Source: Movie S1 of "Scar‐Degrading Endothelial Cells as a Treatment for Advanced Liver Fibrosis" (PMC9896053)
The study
The authors seed cells on a fluorescent type I collagen matrix in culture and measure how much of it the cells break down, comparing cell types and stimulating factors, with liver fibrosis treatment in mind.

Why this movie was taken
It is one of a pair of live recordings comparing human liver sinusoidal endothelial cells (LSECs) with and without stimulation by accutase and phorbol ester (PMA). This one shows the unstimulated, vehicle-treated cells (nLSECs). The cells carry an mVenus-Akaluc construct and appear green; collagen I is red (the paper's assay uses rhodamine-labelled collagen). There is a single panel showing a round collagen matrix with cells on it. The printed clock runs from 12 h to 30 h; its zero point and the frame interval are not stated. Scale bar 500 µm.

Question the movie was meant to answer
Do the collagen matrix and the unstimulated cells on it change over this period, and if so, how and where?

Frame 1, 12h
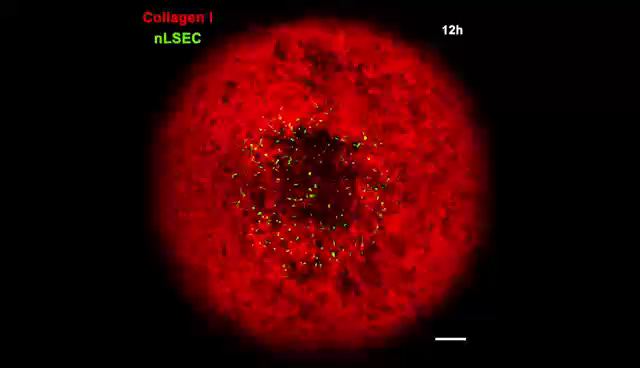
Human liver sinusoidal endothelial cells sit on a disc of fibrillar collagen I, the matrix that accumulates in the scarred liver. In the body these cells line the sinusoids, with little basement membrane beneath them, and take up matrix fragments as scavengers. From other work, endothelial cells open the collagen triple helix with collagenases such as MMP1 and membrane-bound MMP14; the pieces then unfold, and are cut further, diffuse away or are endocytosed. Local loss of rhodamine signal can therefore report degradation, while mVenus marks the cells. PMA activates protein kinase C, which commonly raises MMP expression; these vehicle-treated cells show what happens without that push.

At 12 h the cells occupy only the middle of the roughly 5 mm disc, as scattered individuals and small clusters rather than a joined endothelial sheet. Some are compact and others extend thin processes, so at least part of the population has probably attached and spread. The collagen is already weak in an irregular central patch over 1 mm wide, within the cell-bearing zone, while the cell-free periphery is brighter but mottled. That overlap fits early digestion, but a thinner centre from gel casting, or disturbance during seeding, would look the same. Only growth of the patch can separate these.

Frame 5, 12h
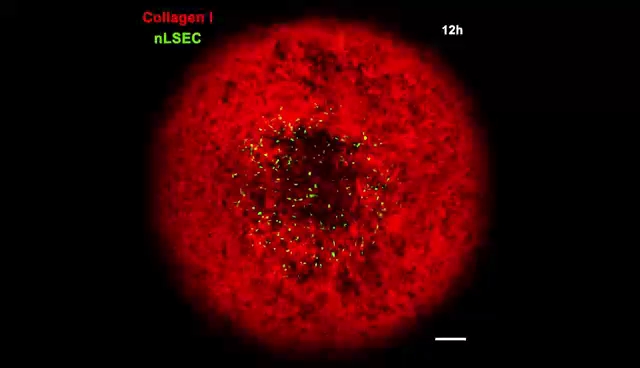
The LSECs and their collagen show no real change here. Each recognisable cell and small cluster keeps its place and shape, including the bright group inside the collagen-poor centre and the elongated cells near its margin, and the patch keeps the same outline. The clock still reads 12 h, so this is probably the same time point held on screen, and the stillness cannot be taken as evidence that the cells are immobile or not digesting matrix.

The finer speckling of the collagen is best read as video encoding sharpening, since it appears at once across the disc, including far from any cell. Pericellular proteolysis by membrane-bound MMP14 would instead be expected to deepen the loss beside cells, while secreted collagenases could spread it further, but gradually. This state is therefore the baseline: cells dispersed over the middle, with a central deficit whose origin is still unresolved.

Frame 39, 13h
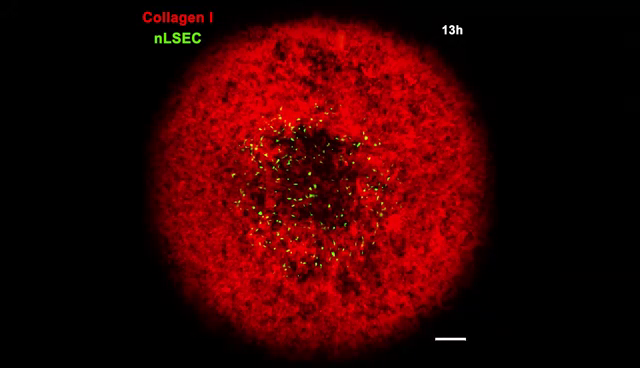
The unstimulated LSECs stay where they are as the clock advances to 13 h, and the collagen deficit does not measurably grow. The cell chain and bright cluster inside the collagen-poor centre, and the groups along its margin, can be matched one by one, with any displacement smaller than about one cell length. Endothelial cells on flat substrates often crawl only some tens of micrometres per hour, so slow migration could go unresolved at this magnification. The cells are therefore not shown to be immobile.

The patch keeps its irregular outline, and no new cleared halo forms around cells sitting on brighter collagen. Any proteolysis during this hour is thus too slow or too local to register, which would fit low basal collagenase activity without PMA. It also means that the deficit, if cell-made, arose before 12 h; uneven casting or seeding damage remains possible. One hour is too short to decide.

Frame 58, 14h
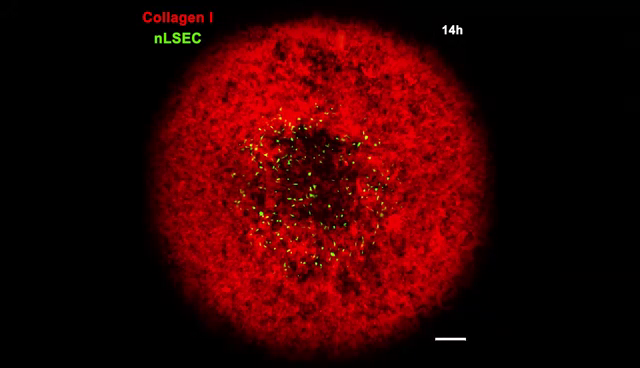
Almost all unstimulated LSECs hold their positions through a second hour, and the matrix beneath them again shows no measurable loss. The exception is at the lower left margin of the collagen-poor centre, where one bright cell enlarges toward its nearest neighbour until the two signals touch at 14 h. This is more likely slow spreading or crawling into contact than division, because the neighbour was already there at 12 h. Elsewhere, slight differences in shape are too small to call migration or rounding.

The cells do not visibly pull the matrix inward. Endothelial cells can gather collagen by actomyosin traction through integrins, but here the disc margin and the mottling beside the cells stay in place.

Smaller dim patches in collagen without visible cells, toward the disc edge, persist unchanged too. Unevenness on this scale can therefore probably arise from casting, which weakens the case that the larger, darker centre must be cell-made, without excluding digestion before 12 h. Low basal collagenase activity remains plausible, but two quiet hours cannot rule out slow turnover.

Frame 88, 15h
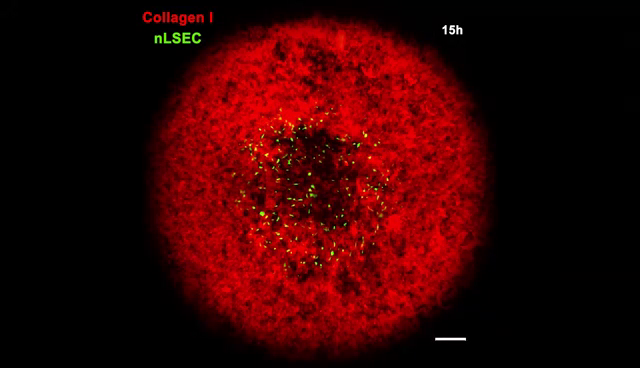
The unstimulated LSECs make only local adjustments, while the collagen stays intact by this measure. At the lower left margin of the collagen-poor centre, the bright cell and the neighbour it had touched merge into one round body by 15 h, and a second neighbour stays close beside it. Two cells drawing together into a tight cluster explains this best; at this resolution fusion, or one cell climbing over the other, would look the same. No cell is seen to divide or leave. Another cell, on brighter collagen below the centre, looks more drawn out, which would fit actin-driven protrusion.

Such remodelling suggests that at least some cells are alive and active, so the stable matrix is less easily blamed on a dead population. The central patch keeps its outline, and the collagen around the cells at its upper right edge does not dim. Contact with collagen, even by cells that change shape and gather, is therefore not producing detectable clearance over these three hours, consistent with low basal collagenase activity.

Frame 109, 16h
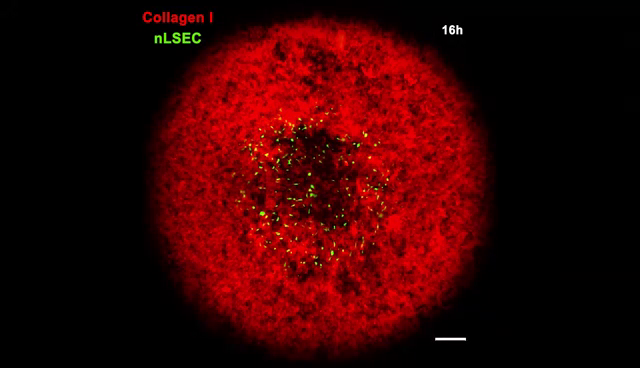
The LSECs and collagen remain essentially unchanged through the fourth hour. The enlarged bright body at the lower left margin of the collagen-poor centre stays attached, round and undivided. Mitotic rounding typically lasts about an hour or less, so its persistence argues against division. Because it formed as two touching cells came together, a tight cluster is the best reading, and its width of roughly 80 to 90 µm, broader than single neighbours, fits that. A rounded, stressed cell remains possible, so the body is weak evidence about the vigour of the population.

The central deficit keeps its sharp upper border and the collagen there does not dim, so no spreading front of secreted collagenase is evident. The cell-free periphery has lost at most 1 to 2% of its rhodamine signal since 12 h, so bleaching is slight and later local loss could be read with more confidence. Basal clearance, if present, remains below detection.

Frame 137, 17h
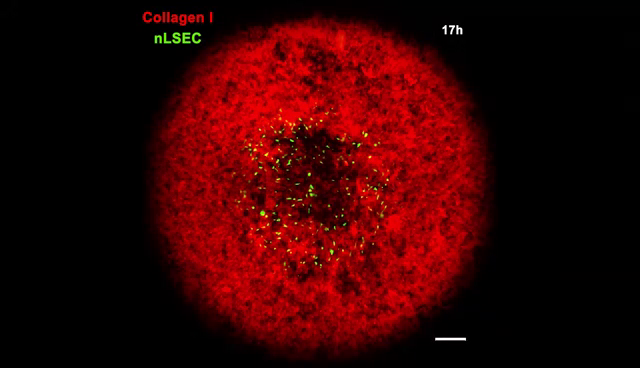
The unstimulated LSECs remain anchored and make only cell-scale adjustments, with no detectable matrix loss in this fifth hour. The bright body at the lower left margin of the collagen-poor centre stays compact and round and now touches the small neighbour below it, but it neither detaches nor separates into daughters. That favours a tight cluster over ordinary mitosis. In the central group the two upper cells swing into line one above the other without leaving the group. The view is renewed about every half hour, so brief protrusion and retraction between images could be missed.

Most cells still hold their mVenus. If the construct is cytosolic, as is probable, membrane rupture would release it, so widespread lysis is unlikely, although retained fluorescence does not prove healthy metabolism. The central deficit and the collagen around neighbouring cells stay the same, so cell presence alone still does not bring measurable clearance.

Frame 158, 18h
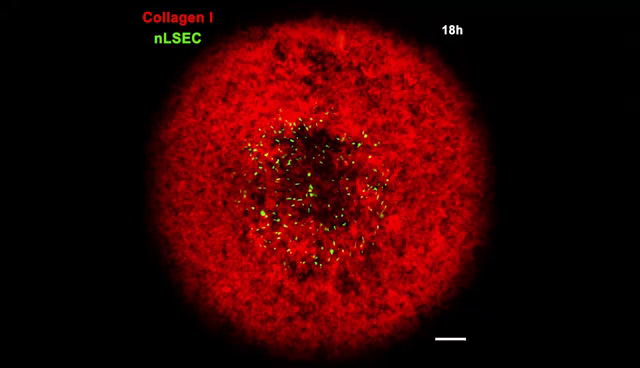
The unstimulated LSECs again stay attached and in place, with no detectable collagen loss in this sixth hour. The three-cell group inside the collagen-poor centre, the row of cells beside it and the clusters along the lower margin can all be matched from 17 h to 18 h, and the collagen around them does not dim. The bright body at the lower left margin now looks slightly less round, so the compaction noted at 17 h should be read as fluctuation rather than progressive rounding.

A stable matrix need not mean that the cells make no collagenase. In other systems, secreted MMPs start as inactive proenzymes and TIMPs block the activated forms, so unstimulated LSECs could hold enzyme in check. This movie cannot distinguish that from low expression. Because the deficit has not grown hour by hour, any digestion that made it before 12 h must since have slowed sharply; a pre-existing thin area remains the simpler explanation.

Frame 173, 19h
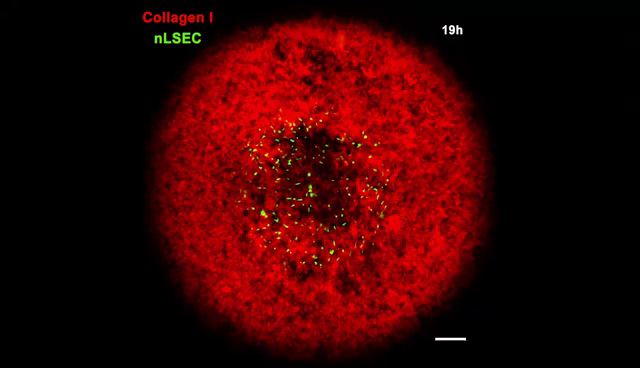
The unstimulated LSECs remain attached and dispersed through the seventh hour, with only cell-scale adjustments and no detectable collagen loss. In the group inside the collagen-poor centre, the upper cell looks slightly narrower at 19 h, and the bright cell on collagen below the centre changes outline a little. Neither leaves its place, so small changes in spreading are plausible, but a slight focus shift could look similar. The central deficit keeps its borders, and the collagen beside these cells does not dim.

The cells also do not join into cords or a sheet, nor do they visibly increase in number. In other cultures, endothelial cells on collagen can form cords when growth factors such as VEGF drive migration and contact. Here sparse seeding, weak stimulation or poor cell condition could each keep them apart; the movie cannot separate these.

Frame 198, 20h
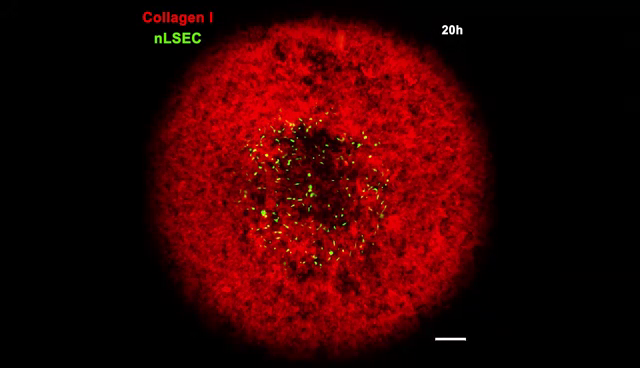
The unstimulated LSECs remain attached through the eighth hour, adjusting shape only slightly, and the collagen shows no measurable loss. The bright cell below the collagen-poor centre looks a little shorter and rounder at 20 h, and the bright body at the lower left margin is again more compact. Both stay in place, so partial retraction of protrusions is possible, though changes this small could also be focus.

Some cells, including those beside that bright body and along the lower right margin, sit in small dim pockets of collagen. Membrane-bound MMP14 could produce such pericellular loss, but continuing digestion should widen or deepen the pockets, and they do not change this hour. Many cells lie on bright collagen without one, and similar pockets occur where no cell is visible. They are therefore probably mostly uneven matrix, although earlier, now-halted local digestion cannot be excluded.

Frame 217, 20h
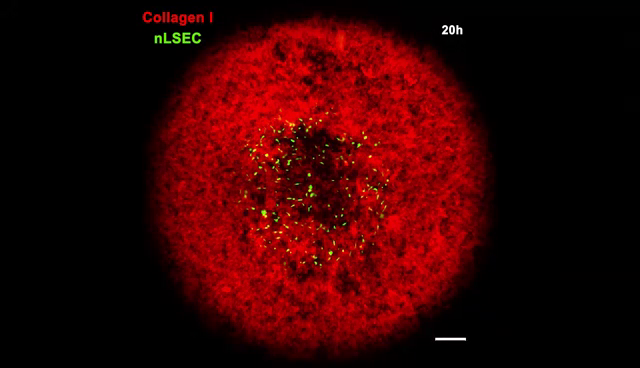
The unstimulated LSECs make only slight adjustments over about half an hour, and the collagen does not change. Although the clock still reads 20 h, a new image has been taken, so this is a short real interval and its quiet is evidence, if weak, of slow movement. The group inside the collagen-poor centre and the row along its upper right edge keep their places, and the deficit keeps its borders.

The bright body at the lower left margin looks slightly less smooth where it meets the small neighbour below it, as expected of touching cells whose outlines shift by less than a cell length. A change this small in half an hour could be protrusion and retraction or could lie within the limits of the recording, so neither is claimed. What is secure is that the cells stay attached and keep their mVenus, and that the collagen deficit has not measurably grown since 12 h.

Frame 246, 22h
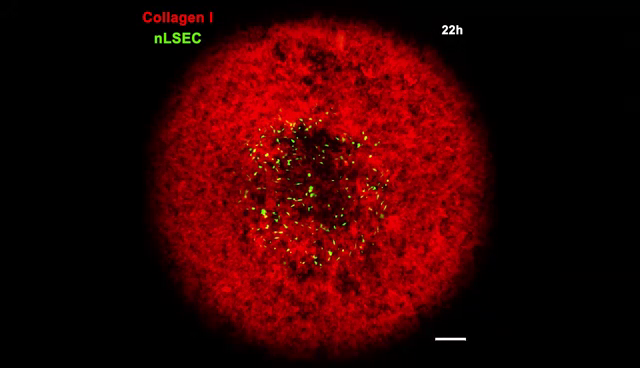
The unstimulated LSECs stay attached as the clock advances to 22 h, and the collagen shows no measurable loss. The group inside the collagen-poor centre, the bright body at its lower left margin and the row along its upper right edge all keep their places. Across the zone, tracked cells have moved a median of about 12 µm in four hours, near 3 µm per hour, and nine in ten less than about 35 µm. That is slow for endothelial cells on flat substrates, though back-and-forth crawling could be missed. Movements inward and outward nearly cancel.

LSECs elsewhere take up denatured collagen chains through the mannose receptor (PMC8542980), so rhodamine could collect inside them. Here the two signals overlap mainly where cells lie on bright collagen, while cells over the dim centre show mostly mVenus. The overlap is therefore better explained by matrix beneath the cells than by uptake, though small endosomes would be unresolved. Low net degradation remains the best reading.

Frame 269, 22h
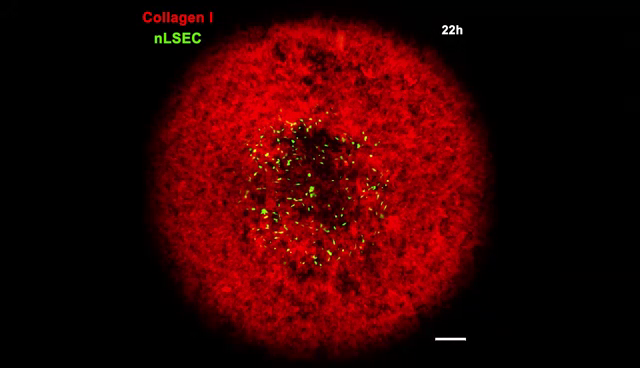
The unstimulated LSECs continue slow local rearrangement, and the collagen does not change. The clock label still reads 22 h, but two further images have been taken since the last one, so about an hour has probably passed. The bright body at the lower left margin of the collagen-poor centre loses contact with the small cell below it, which now lies as a separate streak. That contact had lasted several hours, so it looks like reversible touching and not a stable endothelial junction; the separating cell was already there and is no daughter of a division. The two upper cells of the central group press into one broader signal.

The cells along the upper right edge and the clusters below keep their places, and the deficit keeps its borders. Separate mVenus signals do not increase in number, so the population shows no sign of growth. Making and breaking contacts goes on without any halo opening in the matrix around these cells.

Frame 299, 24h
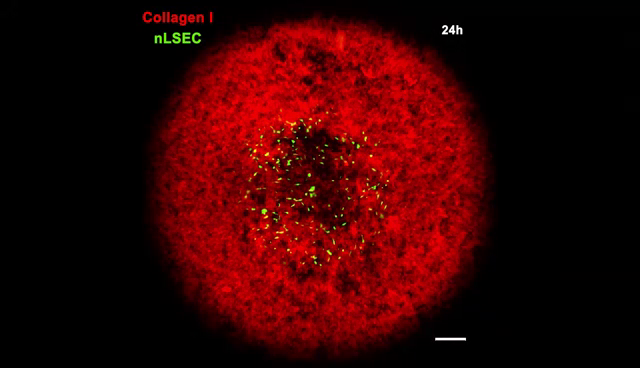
The unstimulated LSECs stay attached and dispersed as the clock reaches 24 h, and the collagen shows no measurable loss. The elongated cells left of the central group and the row along the upper right edge of the collagen-poor centre keep their places. The bright body at the lower left margin is rounder now that its lower neighbour has separated, and the merged upper part of the central group begins to lean to one side.

Half a day of stability also says something about the matrix. Assembled collagen I fibrils resist most proteases other than collagenases and are normally stable at culture temperature. Here neither the cell-bearing centre nor the cell-free periphery dissolves or lifts away; rhodamine in the periphery is only about 4% weaker than at 12 h, as slight bleaching could produce. If the partner culture was handled identically, new loss there could be attributed more readily to stimulation than to gel failure or bleaching. Slow basal digestion could still go undetected.

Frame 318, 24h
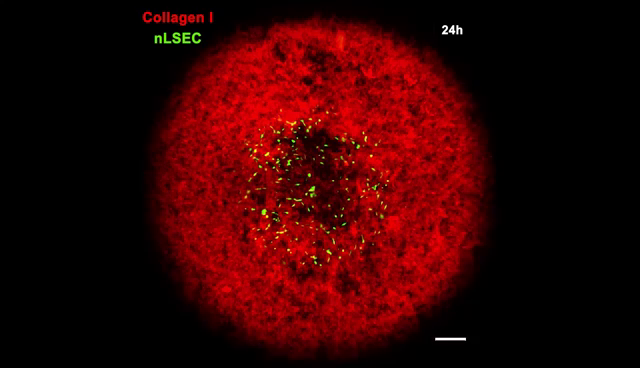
The unstimulated LSECs rearrange slightly, and the collagen stays as it was. The clock label still reads 24 h, but two new images have been taken, so this is about an hour of real behaviour. The bright body at the lower left margin of the collagen-poor centre becomes a little longer and again touches the small cell below it, so this contact breaks and re-forms within hours. In the central group the merged upper cells lean further to one side and lie closer to the cells below. Turnover of actin protrusions and adhesions would produce both.

Most other cells, including the row along the upper right edge and the elongated cells left of the central group, can be matched in place. The deficit keeps its borders. Crisper dark specks appear in the collagen near cells and in the cell-free periphery alike, so they are not new pericellular digestion. Local contact changes thus continue without detectable matrix clearance.

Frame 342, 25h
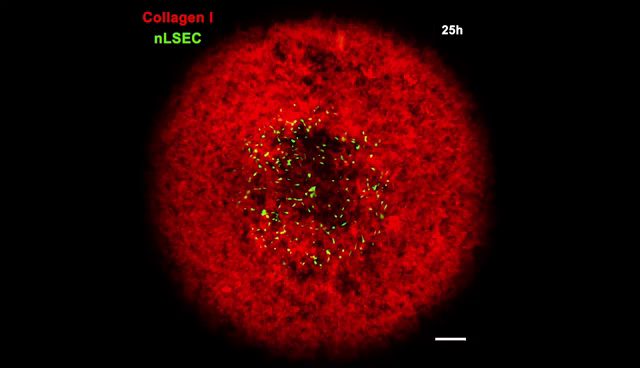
The unstimulated LSECs stay attached and dispersed over the next hour, and the collagen shows no measurable loss. The elongated cells left of the central group and the row along the upper right edge of the collagen-poor centre keep their places, the central group holds as a compact leaning cluster, and the deficit keeps its borders.

One compact spot, as bright as a cell, appears just above the upper margin of the cell zone. Nothing was visible there in the image before, and no track leads to it, so it arrived from above the matrix or is a brief artefact; a resident faint cell cannot explain it. A loose cell or fluorescent particle settling from the medium is possible, and it is not evidence of outward migration or division. The bright body at the lower left margin is again irregular as it touches its small neighbour, which fits a cluster. Neither change comes with a cleared halo in the collagen, so low basal clearance remains the best reading.

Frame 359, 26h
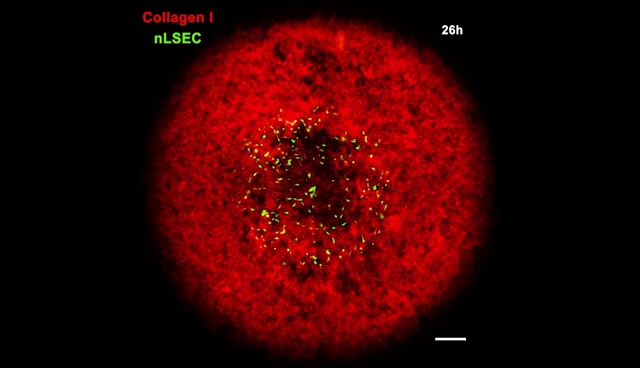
The unstimulated LSECs stay attached and dispersed through this half hour, and the collagen shows no measurable loss. The group inside the collagen-poor centre, the elongated cells to its left and the row along its upper right edge keep their places, and the deficit keeps its borders.

The bright spot above the upper margin is gone, having been present in a single image only. It was too bright to have slipped below detection, and no cell lies near enough for it to have crawled away, so an unattached cell or particle drifting past, or a recording artefact, is most likely. It should not be counted as a cell death.

In human fibroblasts, fibrillar collagen acting through the receptor DDR2 raises the expression and activity of MMP14 (PMC5399112). No delayed clearance appears here, so contact with collagen alone has probably not triggered an effective response, though enzyme made but held inactive would look the same.

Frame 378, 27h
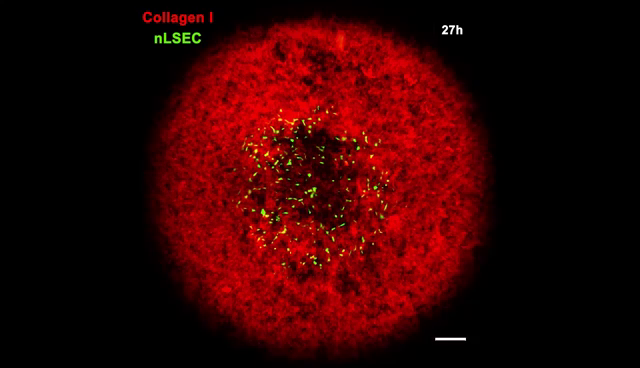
The unstimulated LSECs become visibly more active, while the collagen shows no measurable loss. The bright body at the lower left margin of the collagen-poor centre becomes narrower and more drawn out, the little group beside it is rearranged, and some cells near the lower and upper margins look longer or differently angled. Neighbours change in different ways while the collagen mottling stays fixed, which argues against a stage shift and favours local crawling or spreading, probably driven by actin remodelling and integrin adhesion. Most of the change falls in one half-hour step after the clock reaches 27 h and is several times larger than earlier steps, so the cells seem to be speeding up, although uneven sampling of the recording cannot be excluded.

What might have woken them is not reported: slow recovery after seeding and conditioning of the medium are both guesses. The deficit keeps its borders, and the dim pocket beside the bright body looks no larger or darker. Cell remodelling can thus increase without detectable matrix clearance, though slow digestion remains possible.

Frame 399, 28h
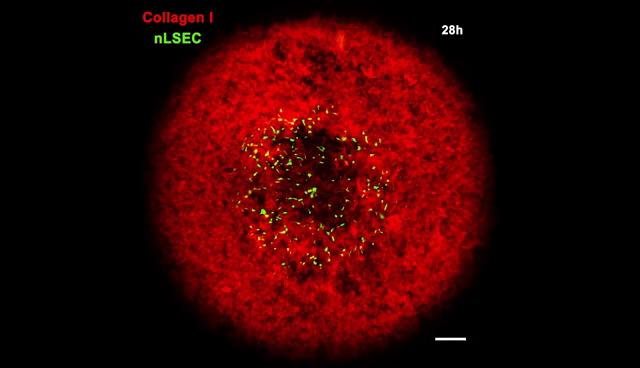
The unstimulated LSECs continue small, cell-by-cell adjustments over the next half hour, with no broad collagen loss. One cell on bright collagen just outside the upper right edge of the deficit becomes flatter, and the cell beside that edge looks more curved. Cells near the bright lower left body shift slightly in outline or angle, and the central group keeps its place. Slow turnover of actin protrusions and integrin adhesions would produce this without net migration. The change is smaller than in the half hour before it, so activity comes in uneven bouts or is sampled unevenly.

A small dark notch shows up against the curved cell. Pericellular proteolysis by MMP14 could make it, but so could a cell moving off collagen that was already thin, or slight misalignment between the two signals. With one isolated spot and an unchanged deficit border, low basal clearance remains the best reading.

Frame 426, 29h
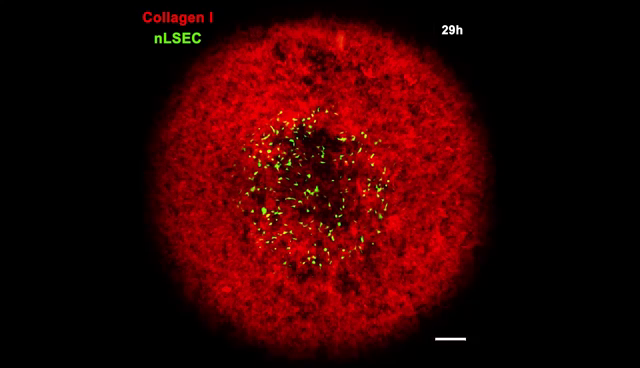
The unstimulated LSECs are at their most active so far, rearranging locally across much of the cell zone without clearing the collagen. Over about an hour and a half, in three large steps, the central group opens into a more branched arrangement, cells in the upper part of the deficit line up into a short chain, and long cells along the upper left rim become shorter or break into separate spots. The cell beside the upper right edge stretches and moves off its earlier place. Neighbours change in different directions, which fits local crawling and turnover of protrusions, probably driven by actin and integrins; the population neither spreads outward nor forms cords. Because the steps before 27 h were much smaller, the cells have probably sped up, though uneven sampling could exaggerate this.

The deficit keeps its broad outline, and the notch beside the curved cell no longer stands out now that the cell has moved, which argues against lasting proteolysis there. Motile behaviour and effective collagenolysis thus appear separable in these cells, although slow or subcellular digestion would escape detection.

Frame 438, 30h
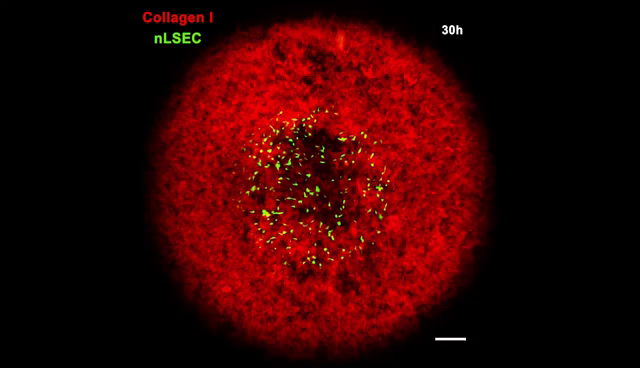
The LSECs rearrange again in the half hour before 30 h, most clearly on the left and in the centre of the cell zone, still without detectable collagen loss. The bright lower left body, a compact oval just before, becomes angular as it joins the small cell below it and reaches toward the row beside it, which straightens into a short line. A loosening cluster fits its long history of touching neighbours, and either that or respreading weakens the idea of a failing cell. The branched central group separates into distinct cells, and the short chain in the upper deficit loosens, so these contacts were transient and not stable endothelial junctions. Cells on the right and along the lower margin change less.

Over the last three hours, trackable cells moved a median of about 23 µm and one in ten some 70 µm or more, faster than before but without net outward drift.

The deficit keeps its broad borders from 12 h to 30 h. Unstimulated LSECs thus remodel locally without measurable net clearance, consistent with low or inhibited collagenase activity. Whether they made the original deficit remains unresolved.

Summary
Human LSECs sit as scattered cells and small clusters in the middle of a collagen I disc, held by adhesion, probably through integrins. To clear fibrillar collagen, cells need active collagenases such as MMP1 or MMP14, and loss of rhodamine signal would report that. At 12 h the collagen is already weak in an irregular central patch. The view is renewed about every half hour, so the slow changes can be followed. Until 27 h cells creep at a median net rate near 3 µm per hour, while making and breaking contacts: at the lower left margin two touching cells merge into a round body by 15 h, and the central group compacts. After 27 h rearrangement increases several-fold; the group branches and separates, and cells throughout the zone change shape or angle. Their mVenus area nearly doubles from 12 h to 30 h without more separate cells, so they spread or brighten and show no sign of proliferating. They form no sheet or cords and do not spread into the periphery. The patch keeps its borders, so adhesion and local motility continue without detectable clearance, consistent with low or inhibited collagenase activity.

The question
The cells change: they rearrange locally, slowly at first and most clearly from 27 h to 30 h, while staying in the same central zone. The collagen does not measurably change: total rhodamine signal falls only about 5%, in the cell-free periphery as well as near cells, as slight bleaching could produce; the central deficit does not deepen or grow, and no lasting halo forms around cells. In the partner movie of dLSECs, apparently the stimulated cells, the same measure falls by about 96% and cells move outward into a ring, so loss on that scale would have been seen here. Slow, subcellular or depth-wise digestion could be missed, as could anything before 12 h, so the origin of the deficit is unresolved.

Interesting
1. The collagen deficit predates the recording and lies within the cell zone. Early digestion that later stopped, seeding damage or thin casting could explain it; I favour a pre-existing defect, with low confidence. The partner disc is also weaker in the middle at 12 h, which fits either casting or digestion. Imaging from before seeding, with cell-free and MMP-inhibited discs, would test this.

2. Cells remodel without clearing matrix, even when they speed up after 27 h, so motility and collagenolysis may be separable. I am confident of the remodelling, fairly confident of the speeding up, and unsure of its cause. Frequent high-magnification imaging with antibodies to cleaved collagen, plus assays of pro- and active MMPs and TIMPs, would distinguish low expression from inhibition.

3. Cells stay in the central zone for 18 hours, yet their mVenus signals grow, mostly after 24 h. Confinement could reflect weak directional cues; the growth could mean spreading, more mVenus per cell or a focus change. I am confident of both observations, unsure of the causes. Tracking raw data with a nuclear marker and viability dye, with and without VEGF, would test them.

